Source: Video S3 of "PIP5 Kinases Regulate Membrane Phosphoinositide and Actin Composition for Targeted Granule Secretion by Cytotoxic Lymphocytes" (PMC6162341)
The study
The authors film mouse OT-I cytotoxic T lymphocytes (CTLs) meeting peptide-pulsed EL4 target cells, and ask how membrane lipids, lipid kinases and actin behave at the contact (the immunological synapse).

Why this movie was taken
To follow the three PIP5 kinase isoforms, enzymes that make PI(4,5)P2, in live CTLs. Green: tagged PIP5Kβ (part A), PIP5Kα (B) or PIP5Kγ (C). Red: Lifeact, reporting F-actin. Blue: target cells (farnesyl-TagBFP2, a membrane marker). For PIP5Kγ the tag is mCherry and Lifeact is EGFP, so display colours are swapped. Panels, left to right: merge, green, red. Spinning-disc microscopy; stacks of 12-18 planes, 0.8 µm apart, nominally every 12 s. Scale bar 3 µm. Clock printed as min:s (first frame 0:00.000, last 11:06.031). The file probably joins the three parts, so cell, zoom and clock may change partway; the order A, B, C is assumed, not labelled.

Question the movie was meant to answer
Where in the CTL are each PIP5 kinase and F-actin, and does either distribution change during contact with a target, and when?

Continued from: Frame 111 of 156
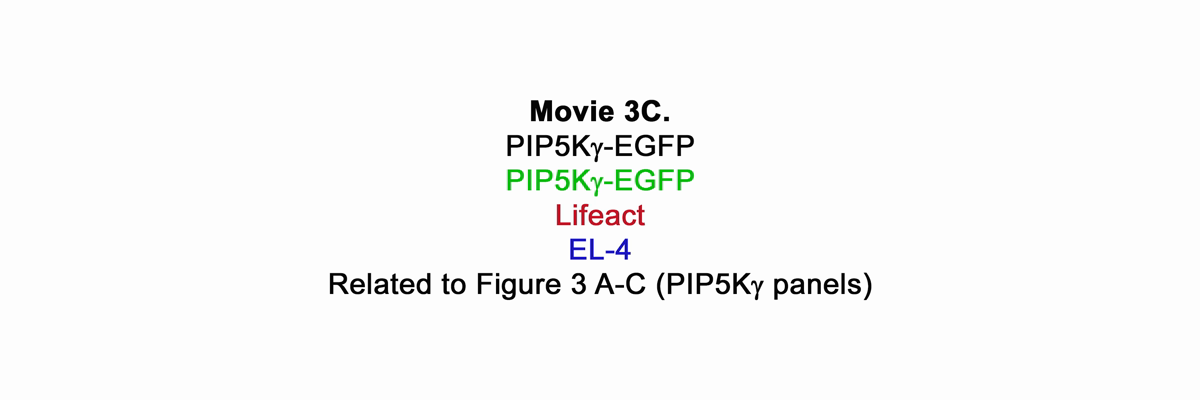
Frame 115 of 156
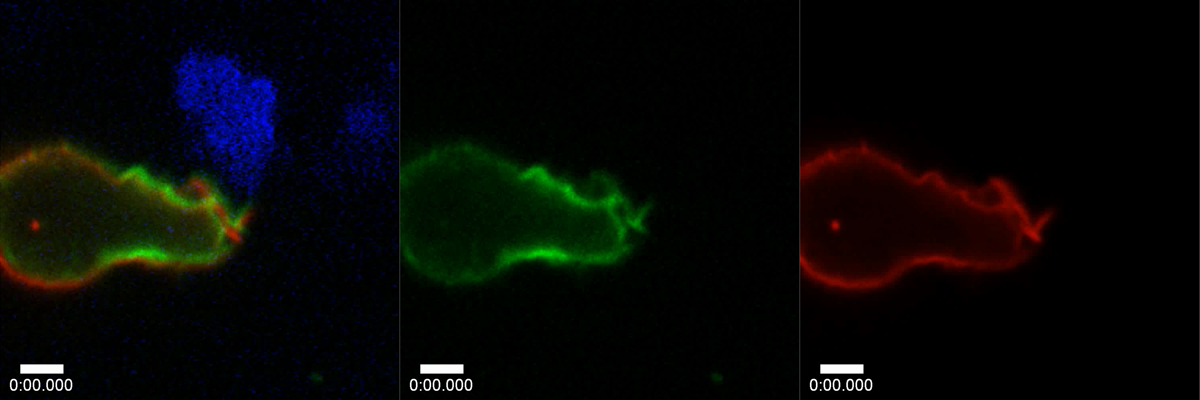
The third CTL, carrying PIP5Kγ, appears poised just before contact. Its smooth, rounded body narrows into an extension roughly 9 µm long, with a folded ruffle and crossed F-actin spikes at its tip, within about 2 µm of the nearest EL4 cell. No flattened interface exists, so this is the pre-synapse baseline. The ruffled end is probably a leading edge, but without movement yet to show direction, a uropod remains possible.

PIP5Kγ is already less even than the other isoforms were before contact: it lines the whole visible membrane but is stronger along both flanks of the extension than around the body, where F-actin remains robust. Folding could explain some of this, less easily the smooth lower flank; talin or curvature preference is possible. The kinase is displaced from actin in the same direction on both flanks, so that separation is probably an imaging offset.

The single F-actin spot inside the body may be an actin-coated vesicle or centrosomal actin; neither is labelled.

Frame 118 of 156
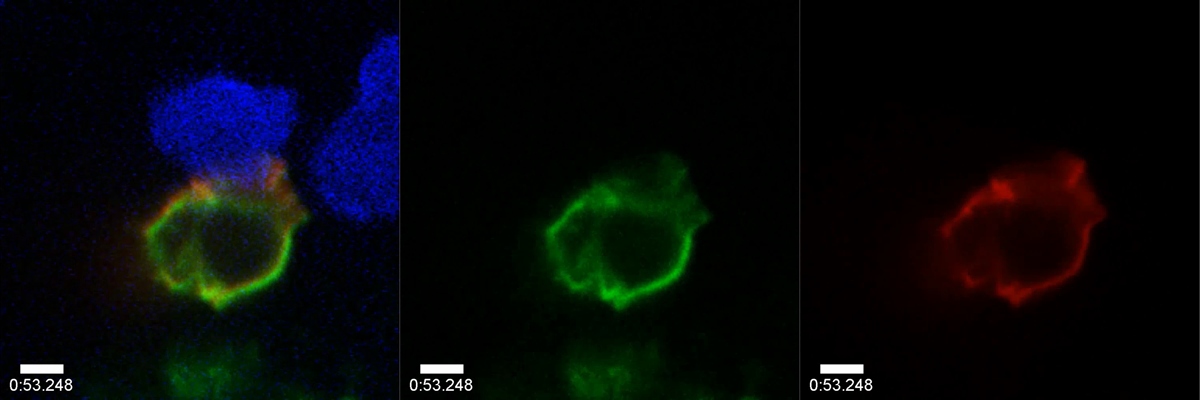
The third CTL has turned from reaching to engaging its target, and an early synapse is forming. By 0:27 its long extension is replaced by a compact outline abutting the target, supporting the ruffled end as the leading edge. Cytoplasm flowing forward by myosin contraction could explain this, but a diffuse actin haze behind the cell suggests that part of the body now lies out of plane, so I can't measure the shortening.

At 0:27 F-actin folds and spikes crowd the contact, where PIP5Kγ is patchy. By 0:53 actin is densest in two shoulders with a dimmer stretch between, and PIP5Kγ is faint there but strong around the rear and outer flank. This could be early clearance of both, though the blurred interface is probably tilted and their order is unresolved.

The far shoulder is rich in actin but poor in PIP5Kγ, giving little support to talin retaining the kinase at the synapse edge. The dark interior is probably the nucleus, and the kinase-bearing strand beside it folded membrane.

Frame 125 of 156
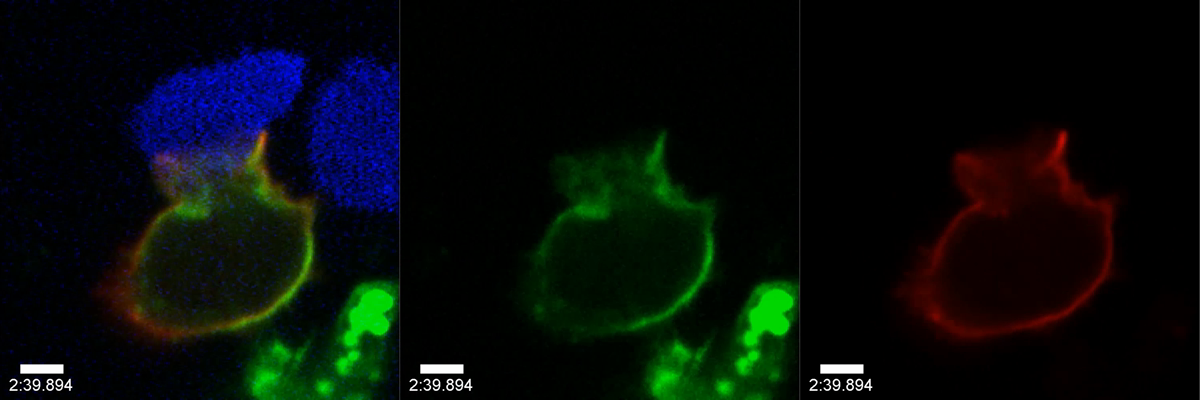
The CTL is consolidating its synapse, and both PIP5Kγ and F-actin are now sparse at its centre. At 1:20 a faint PIP5Kγ band still spans much of the contact. By 1:46 it breaks up, and by 2:39 a roughly 3 µm gap separates two shoulders that hold the target like a collar, with each marker in the gap at about a third of its outer-flank level. Both were already below flank level from 0:27, and the interface is tilted, so this cell does not establish which leaves first. Depletion of a third isoform fits a shared cause, such as falling membrane charge.

PIP5Kγ now marks the inner base of one shoulder and the other shoulder's spike, which sharpens along the target. My earlier point against retention at the synapse edge is therefore weaker, though folded membrane could produce the same signal.

Behind the contact, the creased body becomes a smooth, larger oval, probably by unfolding and moving into the plane. PIP5Kγ fades at one rear corner while actin remains, giving little support to a uropod pool.

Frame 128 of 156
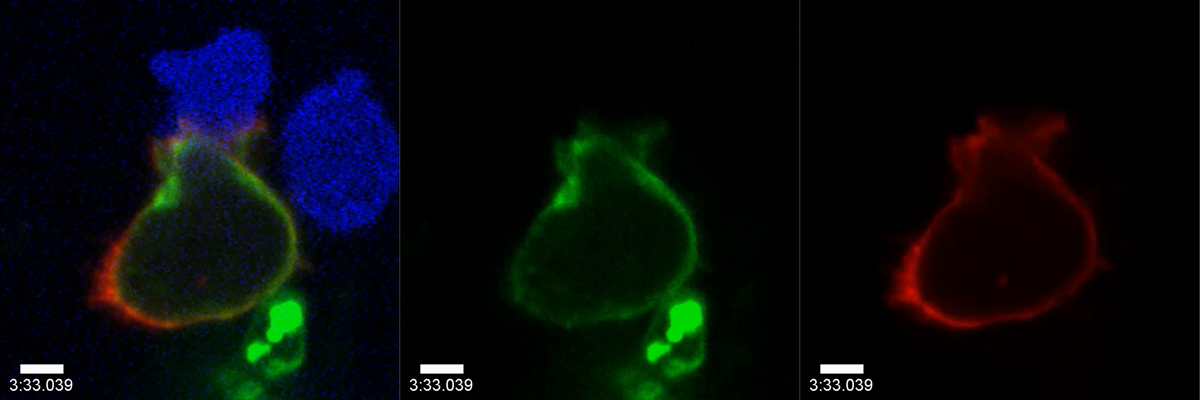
The CTL is pushing its body through the actin collar towards the target. The dark interior advances by roughly 4 µm while the rear moves less than 1 µm, and the waist on one flank straightens into a smooth taper. Rear contraction could drive cytoplasm into the contact, though a shifting section would contribute.

PIP5Kγ along the contact is patchy at 3:06, then sharpens into a thin, faint arc over the cell's tip by 3:33, without becoming brighter than at 2:39. F-actin under this arc rises by about a third but stays weaker than in the two shoulders. Neither marker clearly returns ahead of the other, and the interface is probably just less tilted, revealing membrane that never fully lost its kinase. My earlier reading of its depletion is thus weaker.

F-actin thickens into a spiky tuft at one rear corner where PIP5Kγ remains weak, so this actin needs no local kinase enrichment. The internal F-actin spot is visible again, its identity still unknown. The target narrows and becomes lobed, perhaps from pulling or rolling; this alone does not show killing.

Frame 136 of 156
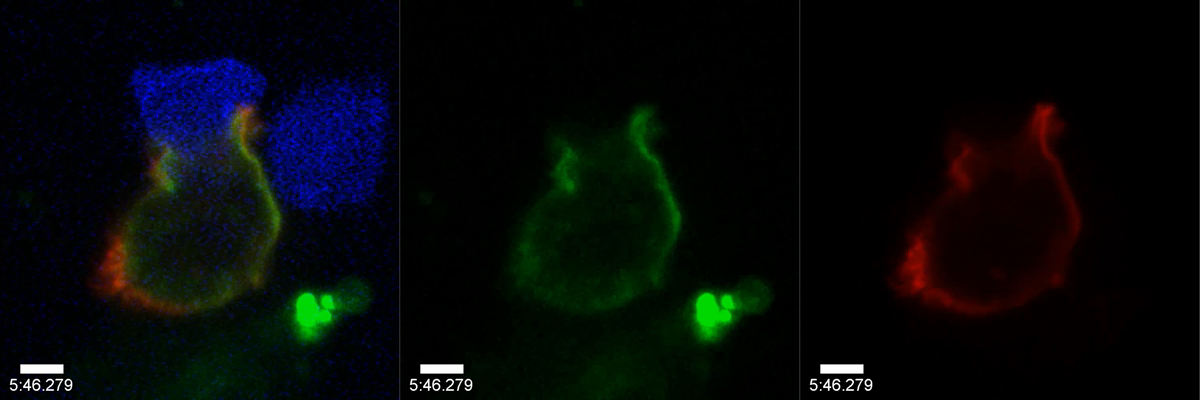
The CTL has reopened its synapse, and the centre is now more clearly depleted of both PIP5Kγ and F-actin than before. At 4:26 and 4:52 a diffuse band of both still spans the contact between two upright shoulders. Between 4:52 and 5:19 PIP5Kγ there falls by about a third and F-actin by about a fifth, while the kinase on the outer flank barely changes. By 5:19 to 5:46 neither forms a continuous edge across a gap of roughly 5 µm. They fade together at this sampling, so the order stays open. The kinase arc at 3:33 was therefore not a lasting recovery, and the body's forward push had already partly reversed by 4:26, unless the section shifted.

The shoulders diverge: one folds back and shortens, while the other extends and hooks along the target. PIP5Kγ follows both and the adjoining flank, which fits retention in adhesive membrane, though folds remain possible. The rear turns dim and hazy, probably from focus drift, so weakness alone is poor evidence of loss. The target's changing lobes could reflect pulling or blebbing; death is unmarked.

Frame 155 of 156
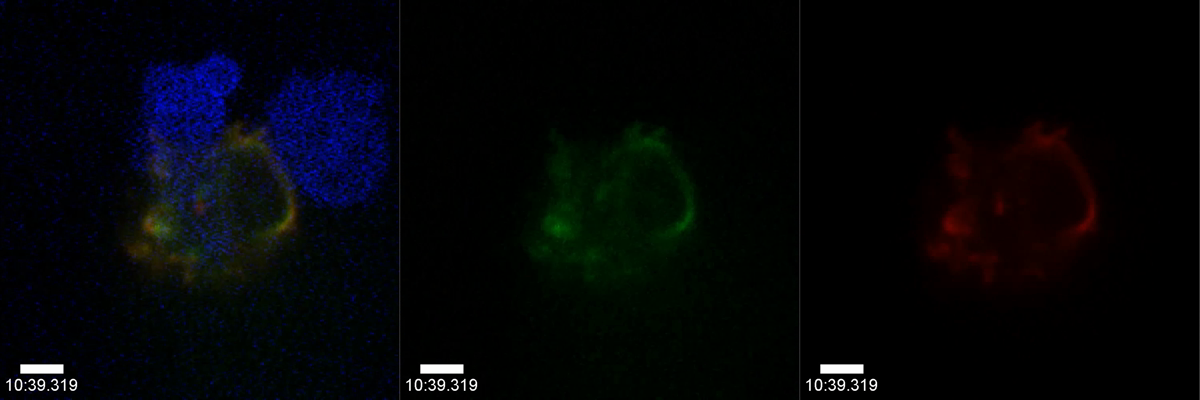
The CTL is dismantling its collar around the target and ends up partly overlapped with it, so the synapse is losing its side-on geometry. One shoulder shrinks into the flank by 7:06, while the other caps the target, then shortens to a peak by 7:59. As the body rounds, only a faint, incomplete edge of PIP5Kγ and F-actin crosses the contact. Partial cortical recovery is possible, but neither marker clearly rebuilds as in the previous two cells.

By 10:39 target membrane covers much of one side of the CTL. The CTL has probably slid under or over its target, or the section has shifted, so gaps there are no longer evidence of synaptic clearance.

Both markers stay strong on the flank facing the second EL4 cell, but no flattened synapse forms there. PIP5Kγ joins actin in the rear tuft by 8:52, so its earlier absence was temporary or focus-related. The internal F-actin spot at the rear fades where it lay by about 6:12, and from 7:06 another persists roughly 5 µm closer to the contact. Polarising centrosomal actin or vesicles could do this, but no path joins the two, so they may be different structures. The target's new lobe alone does not establish killing.

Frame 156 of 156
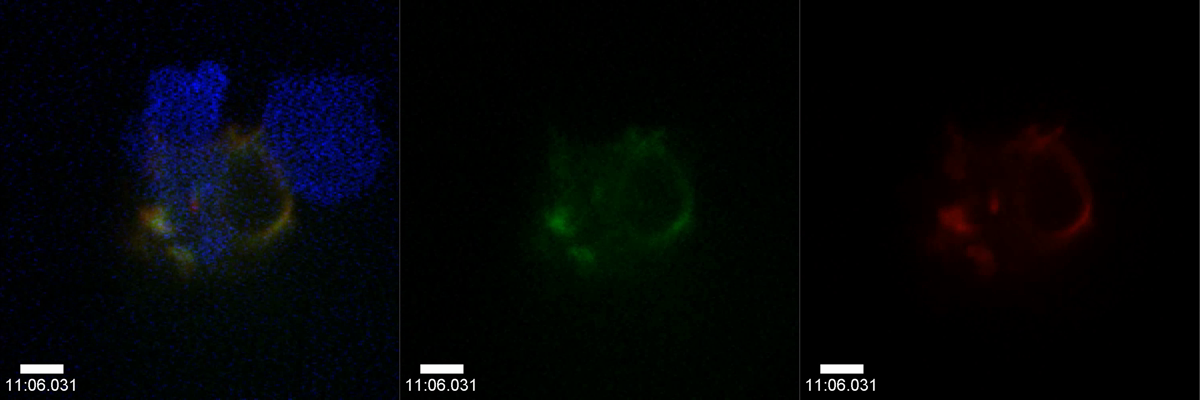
The CTL stays overlapped with its target as the record ends, and no side-on synapse re-forms. Over 27 s the scattered folds in its rear tuft condense into two compact patches carrying both PIP5Kγ and F-actin. Local retraction of the membrane could explain this, though the haze around them also drops, so a small focus shift is possible. Both markers dim along the upper part of the flank beside the second EL4 cell, while the lower part remains distinct, giving no sign of a new synapse. The internal F-actin spot barely moves.

Across the three cells, each isoform lines the membrane before contact, then becomes sparse at the synapse centre along with F-actin. PIP5Kβ and PIP5Kα return with actin; PIP5Kγ's recovery is obscured by overlap. Shared depletion fits a common cause such as falling membrane charge. The order is not shared: PIP5Kβ seems to fall before actin, PIP5Kα with it or later, and PIP5Kγ cannot be ordered. One cell per isoform cannot settle this, and PI(4,5)P2, secretion and target death were not labelled.

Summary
A CTL uses actin-driven protrusions to find a target. At the synapse it opens its cortex, and TCR signalling and local lipid changes probably contribute. PIP5 kinases make PI(4,5)P2, which supports cortical actin, so their local loss could help this opening.

Before contact, each kinase lined the CTL membrane. The PIP5Kβ cell searched and crawled until a target nested between its prongs by about 6:39. Kinase at that edge was then about half its rear level while F-actin stayed strong; both were faint from 8:25 to 9:45. Actin grew back from the synapse edges from 10:12, a thin kinase line spanned the contact by 13:18, and an actin band covered most of it by 15:04.

The PIP5Kα cell made contact at about 1:20. Actin was enriched there and kinase close to flank level at 2:39; both had cleared by 3:32, and both were back as a thin rim by 4:26 to 4:52. Kinase dipped again to about half by 7:59 to 8:25 and partly recovered by 9:45.

The PIP5Kγ cell engaged by 0:53. Both markers were sparse at 2:39, formed a faint band from 3:33 to 4:52, and were depleted again by 5:19 to 5:46. Overlap with the target then obscured any recovery.

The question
The movie answers this partly. It shows the distributions well: all three kinases lie mainly at the plasma membrane, while F-actin forms the cortex and is most concentrated in ruffles and synapse shoulders (frames 8, 73, 115). Both markers become sparse at the contact centre while persisting elsewhere (frames 45, 86, 136). Return is visible for PIP5Kβ (frames 58-66) and PIP5Kα (frames 90-93), but not convincingly for PIP5Kγ. In the same study, a membrane-anchored, kinase-inactive PIP5Kβ still lines a side-on contact whose actin has moved to the shoulders, so such a contact can be seen when the kinase stays.

The order is unresolved. PIP5Kβ is already low between 6:39 and 7:59 under strong actin, but PIP5Kα falls with actin or slightly later, and PIP5Kγ cannot be ordered. One cell per isoform, tilted contacts and 27 s sampling limit certainty. PI(4,5)P2 and granules are unlabelled.

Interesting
1. Actin can stand at a contact where little kinase is seen. In the PIP5Kβ cell, contact actin was two to three times its rear level while kinase was about half; in the PIP5Kα cell, the actin rim was near flank level at 8:25 with kinase about half. Residual PI(4,5)P2 or another isoform might suffice. My confidence is moderate to low, because tilt lowers thin membrane signal more than thick actin. Imaging a PI(4,5)P2 sensor, kinase and actin together, with acute kinase recruitment or PI(4,5)P2 depletion, would test this.

2. Synaptic clearance may be reversible within one contact. PIP5Kγ and actin formed a faint band from 3:33, then the centre reopened by 5:19, and PIP5Kα dipped a second time. Repeated opening could permit several secretion episodes, but a changing section could mimic it. My confidence is low. Faster volumetric imaging with a granule-release reporter would test this.

3. PIP5Kγ was uneven before contact, stronger along the extension's flanks, and later followed the shoulders. Talin binding might hold it in adhesive membrane, although one shoulder was kinase-poor at 0:53. My confidence is low because folds brighten the signal. A talin-binding mutant, compared with wild type and normalised to a membrane marker, would separate these explanations.

